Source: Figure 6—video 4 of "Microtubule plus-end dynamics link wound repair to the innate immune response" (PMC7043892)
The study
The authors use a short pulse of a 405 nm laser to wound the lateral epidermis (the large syncytium hyp7) of living young adult worms, immobilised with levamisole, and film how membrane, cytoskeleton, vesicle markers and signalling proteins behave. They also test links between wound repair and the innate immune response.

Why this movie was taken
It belongs to a set following vesicle markers in wounded epidermis; a companion movie shows the same marker in adult epidermis without a wound. The worm carries dpy-7p::GFP::RAB-5 (strain juEx1919), so bright signal reports RAB-5, a marker of early endosomes, in the epidermis. No RNAi or other treatment is mentioned. Single greyscale panel, fluorescence microscopy. The printed clock (min:sec) runs from 00:00 to 20:00, with about 81 distinct images, so roughly 15 s apart. The caption says an asterisk marks the wound site; it is not visible in the first and last frames. Whether 00:00 is just before or after the laser pulse is not stated. No scale is given.

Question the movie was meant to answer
Does the distribution of RAB-5-labelled structures change after a laser wound, and if so, where and when?

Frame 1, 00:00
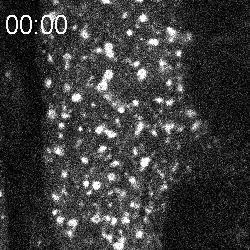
The lateral epidermis here is hyp7, one giant syncytium whose many nuclei share a continuous cytoplasm beneath the cuticle. A hole in its apical membrane therefore threatens a large part of the body covering, and no neighbouring cell has to crawl in; the syncytium must reseal itself. RAB-5 is a small GTPase that, in its GTP-bound form, sits on early endosomes and recruits the tethering and lipid-modifying proteins that let incoming endocytic vesicles fuse, before cargo is recycled or sent for degradation. The laser injury will test whether this endocytic compartment is drawn to damaged membrane, as might be expected if endosomes supply membrane or remove torn pieces.

At this moment the early endosomes are spread throughout the strip of epidermis in focus, as separate puncta of varied size with a few touching pairs or short chains, which could be clustered or fusing endosomes. A faint haze between them is probably cytosolic GFP::RAB-5 or vesicles too small to resolve. The darker flanks probably reflect thinner or out-of-focus epidermis. No ring, gap or local build-up marks an injury, so the endosomes look undisturbed: either the laser has not fired, or RAB-5 has not yet responded. The transgene may itself enlarge some endosomes.

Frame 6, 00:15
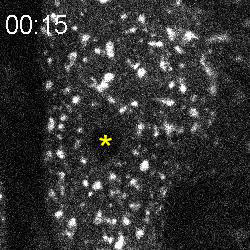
The laser has now injured hyp7, so the 00:00 image was most likely taken before the wound. Early endosomes have vanished from a patch around the marked site: the touching pair just beside it and the single puncta below it are gone, and the cytosolic haze there has fallen to about background. The asterisk and its dark surround hide only the middle of this patch. Endosomes just outside it kept nearly the same places and are not crowded at its edge, so the missing ones were probably bleached, destroyed or lost with leaking cytoplasm rather than pushed aside. GFP alone cannot separate these. Epidermis well away from the wound is also dimmer, by about a fifth, so stray laser light or a change of focus reaches beyond the patch.

No RAB-5 ring or cluster has formed at the margin. In this epidermis calcium is known to enter within seconds of wounding (PMC7855202), so endosome recruitment, if it occurs, is slower. On one flank, away from the wound, elongated RAB-5 structures have appeared; they could be tubular endosomes or ones in motion, but a small shift in tissue or focus is as likely.

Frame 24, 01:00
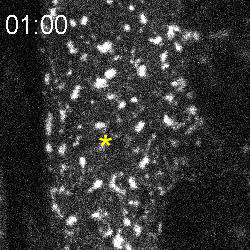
Early endosome signal is starting to return to the injured patch. A RAB-5 structure becomes faintly visible at the wound's edge by about 00:45 and is bright by 01:00, while weak signal refills the dim cytoplasm around the mark. No endosome can be followed travelling in, so cytosolic GFP::RAB-5 may be loading onto membrane there, either new endocytic vesicles or bleached endosomes regaining fluorescent protein; an endosome rising into focus is also possible. One structure is not yet a recruitment response, and no ring encloses the wound.

Nearby endosomes are remodelling. A touching pair drew into a rod by 00:30, then resolved into two bodies by 01:00, so it had probably not fused permanently. Other endosomes have formed curved chains or tubules, including an arc a short distance from the wound. Similar arcs lie farther away, so this may be ordinary endosome dynamics. The elongated flank structures seen at 00:15 mostly disappeared within 15 s, favouring movement or a focus shift over stable tubules.

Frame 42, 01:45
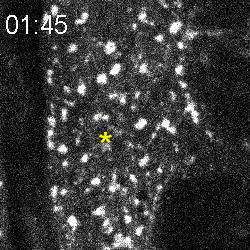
The early endosomes keep exchanging shape, but hyp7 is not yet gathering them at the wound. The structure at the wound's edge, compact at 01:00, bowed into a small arch by 01:15 and became two touching puncta by 01:30. It sits slightly farther from the mark than before, so it is not closing in. Only weak RAB-5 signal lies on the wound's other side, and much of the injured patch remains poor in bright endosomes.

The clearest remodelling is along one flank, well away from the injury, where an endosome gained a thin tail by 01:30 that resolved into a beaded row by 01:45. Elsewhere a fine strand extended from one endosome at 01:15, broke up, and by 01:45 a similar strand met a different body. These are probably tubules being drawn out and cut, or vesicles moving along microtubules, though neither is labelled. The arc near the wound has compacted into a cluster. Such changes far from the damage favour ordinary endosome traffic over a local wound response.

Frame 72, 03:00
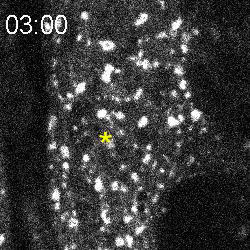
Early endosomes are refilling one side of the wound patch, but hyp7 has neither enclosed the injury nor gathered them there beyond their usual density. The pair at the wound's edge dimmed to one clear punctum by 02:00. From 02:30 that body brightened, small RAB-5 structures formed an arch beside it by 02:45, and by 03:00 a second bright body stood there, with weaker signal reaching toward the mark. That half of the patch now carries about as much RAB-5 signal as epidermis elsewhere, while the opposite half holds only about two-thirds, so this looks like recovery more than recruitment. Fusion of arriving vesicles or fresh RAB-5 loading could explain it; no inward stream is visible.

Farther out, two large endosomes closed the gap between them by about 02:15 and stayed in contact, probably docked, since two lobes persist. A third intermittently shows a dim centre, as expected if RAB-5 coats the membrane of an enlarged endosome, and its short tail extended and withdrew. The flank's beaded row condensed into one round body. This distant remodelling still looks like ordinary traffic.

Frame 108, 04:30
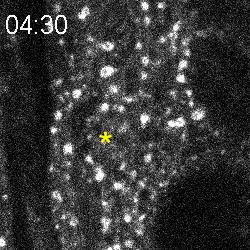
Hyp7 still shows no sustained RAB-5 recruitment; the endosomes beside the wound have instead moved away from it. The brightest body there stayed strong and widened by 04:00, then shrank and dimmed by 04:30 with its neighbour still beside it. Its distance from the mark has nearly doubled since 01:00. A large endosome on the wound's flank shifted the same way by less, while one on the opposite side hardly moved, so cytoplasm on this side may be spreading or swelling, carrying endosomes with it. Endosomes across the epidermis have softened since 03:00, so slow focus drift probably explains part of the dimming. Only faint, diffuse signal lies near the mark, probably cytosolic RAB-5 or vesicles too small to resolve, with a darker, endosome-poor band along one side.

A short distance away, the two docked bodies lost their separate lobes by about 03:45 and now look like one larger body with a dim centre. RAB-5 is known to promote such fusion, but overlap and the softer focus could merge two bodies equally well. On the near flank, a tailed endosome became compact, by retraction, fusion or pinching off of the tail.

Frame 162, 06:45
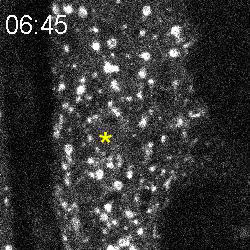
The wound is again surrounded by a patch empty of bright endosomes at 05:00, and hyp7 then begins to refill it from the edge. The two bodies of the earlier modest cluster spread into a loose streak by 04:45 and were gone at 05:00. The whole epidermis changed focus at that moment, so they may have left the focal plane rather than dispersed. In the new plane, RAB-5 signal around the mark was only about 0.56 of that elsewhere at 05:00 and had recovered to about 0.83 by 06:45. On the wound's previously sparse side, two small endosomes can be followed coming about a fifth closer to the mark from about 05:15–05:30, and small RAB-5 structures become more numerous there. Movement along the cytoskeleton or contraction of the surrounding cytoplasm could carry them in.

A short distance away, RAB-5 structures aligned into a curved, tubule-like strand by 05:30, then broke into separate puncta by 06:00. This suggests tubule scission or vesicles briefly lining up. The large docked body stretched into a rod by 05:15 and is unevenly two-lobed, so complete fusion is uncertain. Another endosome has a clear dim centre, consistent with RAB-5 on its limiting membrane.

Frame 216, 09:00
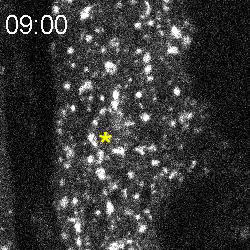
Early endosomes are now assembling around the wound, so hyp7 shows its first sustained local RAB-5 response, several minutes after injury. Signal around the mark passed that of epidermis elsewhere at about 07:30 and is about 1.4 times it by 09:00. On one side, a short streak at 07:00 was flanked by a second arm by 07:30, and the two formed an arch by about 08:15 that persisted at 08:30. By 09:00 RAB-5 bodies continue down the adjacent flank, where a small punctum has given way to a bright elongated structure right beside the mark, and others lie below it. Together they make a broken ring around an endosome-poor centre; one side has mostly diffuse signal.

The arch built up in place, but below the wound the edge of the endosome-bearing cytoplasm has kept drawing in. Short-range movement therefore contributes, along with local endocytosis or RAB-5 loading. Early endosomes carrying EEA-1 are also recruited to wounds in this epidermis (PMC13762749). They could retrieve damaged membrane or remodel the repair site, but the marker cannot show which. Beaded rows also appeared on the opposite side by 08:15–08:30, possibly vesicles on cytoskeletal tracks. The large two-lobed body has rounded up again, making fusion somewhat likelier.

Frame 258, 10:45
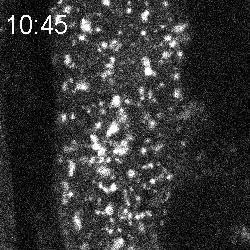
Hyp7 is strengthening the RAB-5 response at the wound: early endosomes now crowd around the injury site instead of leaving only a broken ring. The side that had mostly diffuse signal changed most. A curved strand reached toward the wound by 09:30, bright bodies stood there by 09:45, and by 10:00 endosomes flanked the wound on both sides, with RAB-5 signal about 1.85 times that elsewhere. The focus changed at 10:15, after this rise. By 10:45 the bodies are larger and closer together, around a small, still dim centre, and the excess is about the same. The removed asterisk exposes that centre, but bright bodies also fill places it never covered.

Diffuse signal giving way to discrete bodies suggests cytosolic RAB-5 loading onto membrane, or small vesicles clustering and fusing; endosomes entering focus may add some. No directed inward stream is visible in this interval, so long-range delivery remains unproven. The pattern fits endocytic retrieval of damaged membrane, though the marker cannot show that.

Farther out, a large dim-centred endosome faded and gave way to a beaded row, perhaps by fragmenting or shedding RAB-5 during maturation. Two others met by 09:45 and remain two-lobed, so they are docked rather than clearly fused.

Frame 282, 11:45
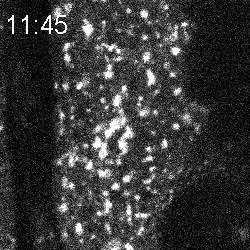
Hyp7 is organising the crowded early endosomes into a nearly continuous RAB-5 collar around the wound. The wedge-shaped body on one margin lengthened from about 11:15 and by 11:45 had joined the patchy signal at its outer end, forming a thick bar. On the opposite margin, a separate body appeared beside the main cluster by 11:30, and the two formed a curved arm by 11:45. The dim centre has become better defined without clearly shrinking, and the collar remains open at one end, where only weak signal lies.

Growth by joining neighbouring bodies suggests endosomes tethering or fusing at the rim, or RAB-5 loading onto membrane between them; this resolution cannot separate these. Actin rings are known to form around wounds in this epidermis, so cytoskeleton may be positioning the endosomes, but it is unlabelled here.

Elsewhere, endosomes still shift between puncta and short chains without comparable accumulation, which favours a local wound response over a general brightening or focus change.

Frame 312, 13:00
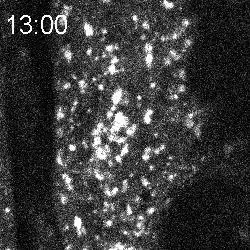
Hyp7 keeps early endosomes concentrated at the wound, at about twice the signal of epidermis elsewhere, but the collar is being remodelled rather than simply closing. The bar on one margin thickened into a wedge by 12:15, and its broad end rounded into a large, very bright body by 12:30. That body looked stretched and patchy at 12:45 and compact again at 13:00. The whole epidermis dimmed and recovered with it, so a different focal plane at 12:45 probably accounts for much of this, and whether the body is one organelle or a tight cluster of endosomes stays open.

Around it, continuous arms have broken into smaller bodies, several with dim centres from 12:15 to 12:30, as expected for RAB-5 on the membrane of swollen endosomes. By 13:00 a short curved strand crosses part of the formerly dim centre, so RAB-5 membranes now reach inward from the rim. This could be endosomes moving in or forming at the repair site; no path can be followed.

Farther away, a fine beaded strand lengthened at 12:00 and broke up by 12:30, consistent with continuing tubule or track-based traffic.

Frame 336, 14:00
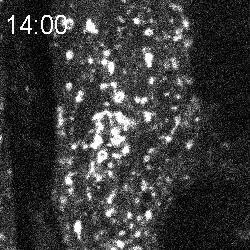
Hyp7 keeps its early endosomes packed at the wound but continues to rearrange them, without steadily closing the collar. The very bright body at the rim loosened by 13:15 and drew out into a slanted streak by 13:45, supporting a tight cluster of endosomes over one stably fused organelle. By 14:00 a curved RAB-5 band links the neighbouring side arm toward that streak, nearly bridging one end of the collar. It took shape within about 15 s from nearby patchy signal, so clustering or tethering of local endosomes is likelier than long-range delivery. The inward strand seen at 13:00 has thickened into a compact body, while a dim gap still separates it from the side arm.

Just outside, an elongated endosome rounded up and shows a dim centre by 13:45, as expected for RAB-5 on a swollen endosome's membrane. A beaded strand reached almost to it at 13:30, then broke into puncta by 13:45: probably a tubule being cut or vesicles briefly aligned, with no transfer demonstrated.

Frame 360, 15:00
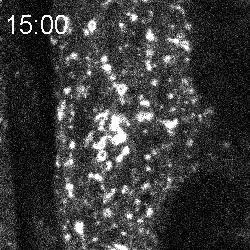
Hyp7 is still holding early endosomes at the wound, but it is concentrating them on one side of the collar. The band that nearly bridged one end at 14:00 turned patchy, passed through small loops at 14:30 and had opened again by 14:45, so that link was transient. The opposite arm gathered its separate bodies into a thick, very bright mass by 15:00, while the first arm thinned and broke up. Endosomes may be tethering or fusing along the rim, or RAB-5 may be shifting between membranes.

Just outside the rim, a RAB-5 body appeared by 14:30 where there had been only haze, then by 15:00 met its neighbour as one elongated structure. It may have left the collar or formed locally; its path is not resolved.

Farther out, a long endosome separated into two bodies by 14:30, consistent with fission or undocking. A swollen, dim-centred endosome persisted, and by 15:00 a beaded row led up to it, perhaps vesicles aligned on a track.

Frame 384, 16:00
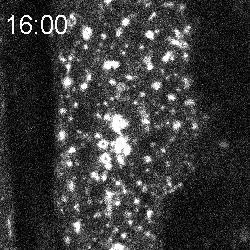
Hyp7 is condensing the RAB-5 collar further into one side of the wound, and neighbouring endosomes can now be followed as they join it. A small body stood beside the thick arm at 15:15, touched it by 15:45 and was no longer separate at 16:00. A body below drew alongside over the same period and joined too. By 16:00 the arm is two broad, bright masses linked by a narrow neck. Tethering or fusion over short distances probably contributes, though overlap is not excluded.

The opposite arm is sparser. A RAB-5 bridge arched across to the thick arm until 15:30, then thinned and broke, leaving two dim-centred bodies like swollen endosomes. A beaded strand reached outward toward the flank at 15:15 and had gone by 15:45, with no transport direction evident. The epidermis was in a different focal plane at 15:15–15:30, so the strand and part of the bridge may simply have been visible only then.

Farther out, the swollen endosome with the beaded row faded to a faint ring. It may be shedding RAB-5, as maturing endosomes are known to do (PMC11914609), or leaving focus.

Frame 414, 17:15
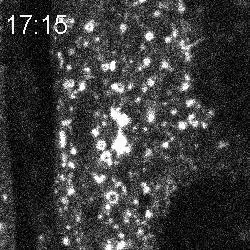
Hyp7 is holding its early endosomes in the one-sided cluster beside the wound and keeps reshaping it, with no further steady build-up. The thick arm stretched into a curved column by 16:30, and its upper mass sent a short RAB-5 arm across the wound. The lower mass met the opposite arm at 17:00, briefly making a nearly closed ring. By 17:15 both links had gone, leaving two masses joined by a thin neck. The bridges form and break within about 15–30 s, so they are probably transient tethering, tubules or overlap, and the 16:00 merger need not have been complete fusion.

On the opposite arm, the dim-centred endosomes stay separate, one a clear ring, consistent with RAB-5 on the membrane of swollen endosomes. Below the wound, a beaded column gave way by 16:15 to a larger ring that persists at 17:15. Vesicle fusion into one enlarged endosome could explain this, as could one entering focus. Farther away, a long-docked pair is separating again, so ordinary traffic continues.

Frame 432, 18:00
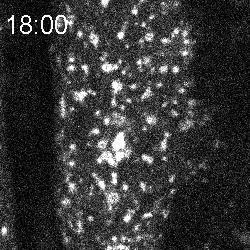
The wound-side RAB-5 cluster has come apart into two, and its upper mass then drops out of clear view. The thin neck between the masses had parted by 17:30, so they were tethered or overlapping, not one fused organelle. By 17:45 the upper mass drew out a strand away from the lower one, while still bright. By 18:00 only a diffuse patch with a small punctum beside it remained. The focus changed across the whole epidermis between 17:45 and 18:00, so the mass may have left the focal plane; dispersal into small vesicles or RAB-5 release during maturation could contribute but cannot be separated from this. A neighbouring endosome farther along then carried a beaded tail pointing back toward the patch, so some membrane may have left as a tubule, though no transfer is resolved.

The lower mass stays bright, and by 18:00 the broadened base of the opposite arm meets it, forming a cup at that end. A separate dim-centred endosome persists beside it, and the large ring below the wound remains but is dimmer.

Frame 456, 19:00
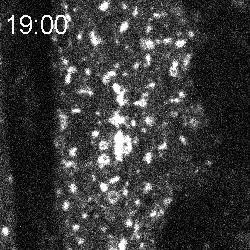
The upper part of hyp7's RAB-5 cluster is visible again at its old site, though smaller than before. The diffuse patch stayed dim through 18:30, held distinct bodies by 18:45 and is one compact bright mass at 19:00, covering about three-quarters of the area it had at 17:15. Focus was drifting back slowly over this minute, so endosomes that had stayed there may simply be returning to the focal plane; RAB-5 reloading or small vesicles clustering again is possible but not needed. The neighbour's beaded tail hooked over by 18:15 and became a second body by 18:30, so that membrane was gathered locally, with no transfer to the patch seen.

The cup at the other end has opened. The opposite arm's base separated from the bright mass by 18:30 and now sits as a dim-centred body below the earlier one, probably two swollen endosomes. The bright mass has lengthened into a column, with a dim-centred companion along its outer side, docked or overlapping.

Farther out, a beaded strand linked two bodies at 18:45 and was breaking into puncta by 19:00, so ordinary traffic continues.

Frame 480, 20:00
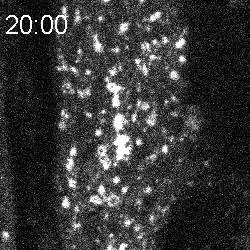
Hyp7 still holds its early endosomes beside the wound at 20 minutes, so the RAB-5 response outlasts this recording. It is weaker than before: signal around the wound is about 1.7 times that of epidermis elsewhere, against about 2.1 times at 16:00–17:45, though the focus change at 18:00 may account for some of the fall. The column and its dim-centred companion lost their clear boundary by 19:45 and now form one broad, uneven mass. They may have fused or packed together, but earlier separations here warn against calling it permanent. The upper mass bowed at 19:15, rounded by 19:45 and now almost touches the broad mass.

On the opposite arm, the two swollen, dim-centred endosomes drew together by 19:30 and remain a chain with separate lumens, suggesting docking without full fusion. Below the wound, a neighbour that appeared near the large ring by 19:30 has brightened and now abuts it.

Compared with the scattered endosomes at 00:00, RAB-5 gathered locally from about 07:30–09:00, first around the wound and then mainly along one side. That fits endocytic retrieval or membrane remodelling during repair, but this marker alone shows neither cargo uptake nor membrane closure.

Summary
Hyp7 is a syncytium, so it must repair its own surface without help from neighbouring cells. RAB-5 on early endosomes promotes tethering and fusion of incoming endocytic vesicles. At 00:00 these endosomes were scattered through the epidermis. By 00:15 they had vanished from a patch around the wound, probably through bleaching, destruction or leakage. Signal partly returned by 01:00–03:00, but no more than the usual density, and endosomes on one side drifted away from the wound until about 04:45. A patch without bright endosomes surrounded the wound at 05:00, when the focus also changed.

From about 05:15 endosomes on one side moved closer. RAB-5 signal passed that of epidermis elsewhere at about 07:30, reached 1.4 times it at 09:00 and slightly over twice it from 12:00 to 17:45. Endosomes flanked the wound by 10:00 and formed an open collar by 11:45, which never steadily closed. From 15:00 RAB-5 concentrated along one side, in two bright masses by 16:00. Bridges formed and broke within 15–30 s. The cluster persisted at 20:00, at about 1.7 times the surroundings. Short-range movement, local endocytosis and RAB-5 loading could all have built it; membrane retrieval is a plausible function, not one shown here.

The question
Yes, RAB-5 distribution changes at the wound, and the movie answers this clearly for this worm. Endosomes scattered at 00:00 are lost locally by 00:15, gather in a broken ring by 09:00, form a collar at 11:45 and occupy mainly one side from 15:00 to 20:00. Endosomes farther away keep shifting without comparable accumulation, and the rise was well under way before the 10:15 focus change, which argues against general brightening or refocusing. In the unwounded companion movie, similar patches over two minutes stayed between about 0.7 and 1.25 of the average. EEA-1-marked early endosomes are also recruited to wounds in this epidermis (PMC13762749).

The timing is only partly answered. Focus jumps at about 05:00, 08:00, 10:15, 12:45, 15:15 and 18:00 blur the onset and several apparent fadings, and the exact laser time is unstated. The movie does not show where most of the RAB-5 came from or whether it helps repair. One animal with a transgenic marker cannot establish how typical the response is.

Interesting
1. Outward, then inward. Endosomes on one side nearly doubled their distance from the wound between 01:00 and 04:15; on another side they came about a fifth closer by 06:45, before the cluster formed. Swelling followed by contraction, or capture on the cytoskeleton, could explain this. I am moderately sure of the movements, but the cause is a guess. Film RAB-5 with actin, microtubule and membrane markers as fast z-stacks, then disrupt each cytoskeleton.

2. Collar to one-sided cluster. By 16:00 the bright masses lie mainly on one side of the wound. Repair may be polarised by cytoskeleton or uneven damage. The asymmetry is clear in this plane; the cause is a guess. Repeat in many worms, mapping the damage with a membrane marker.

3. Swollen endosomes near the wound. Dim-centred bodies persist on the sparser side at 16:00 and 20:00, and below the wound at 20:00. They could reflect fusion, heavy uptake or stalled maturation. They are probably enlarged endosomes, but similar bodies, and short-lived strands, also occur in the unwounded companion worm, so wounding need not cause them. Compare sizes in both, use endogenously tagged RAB-5, and add RAB-7 and a membrane-uptake dye.

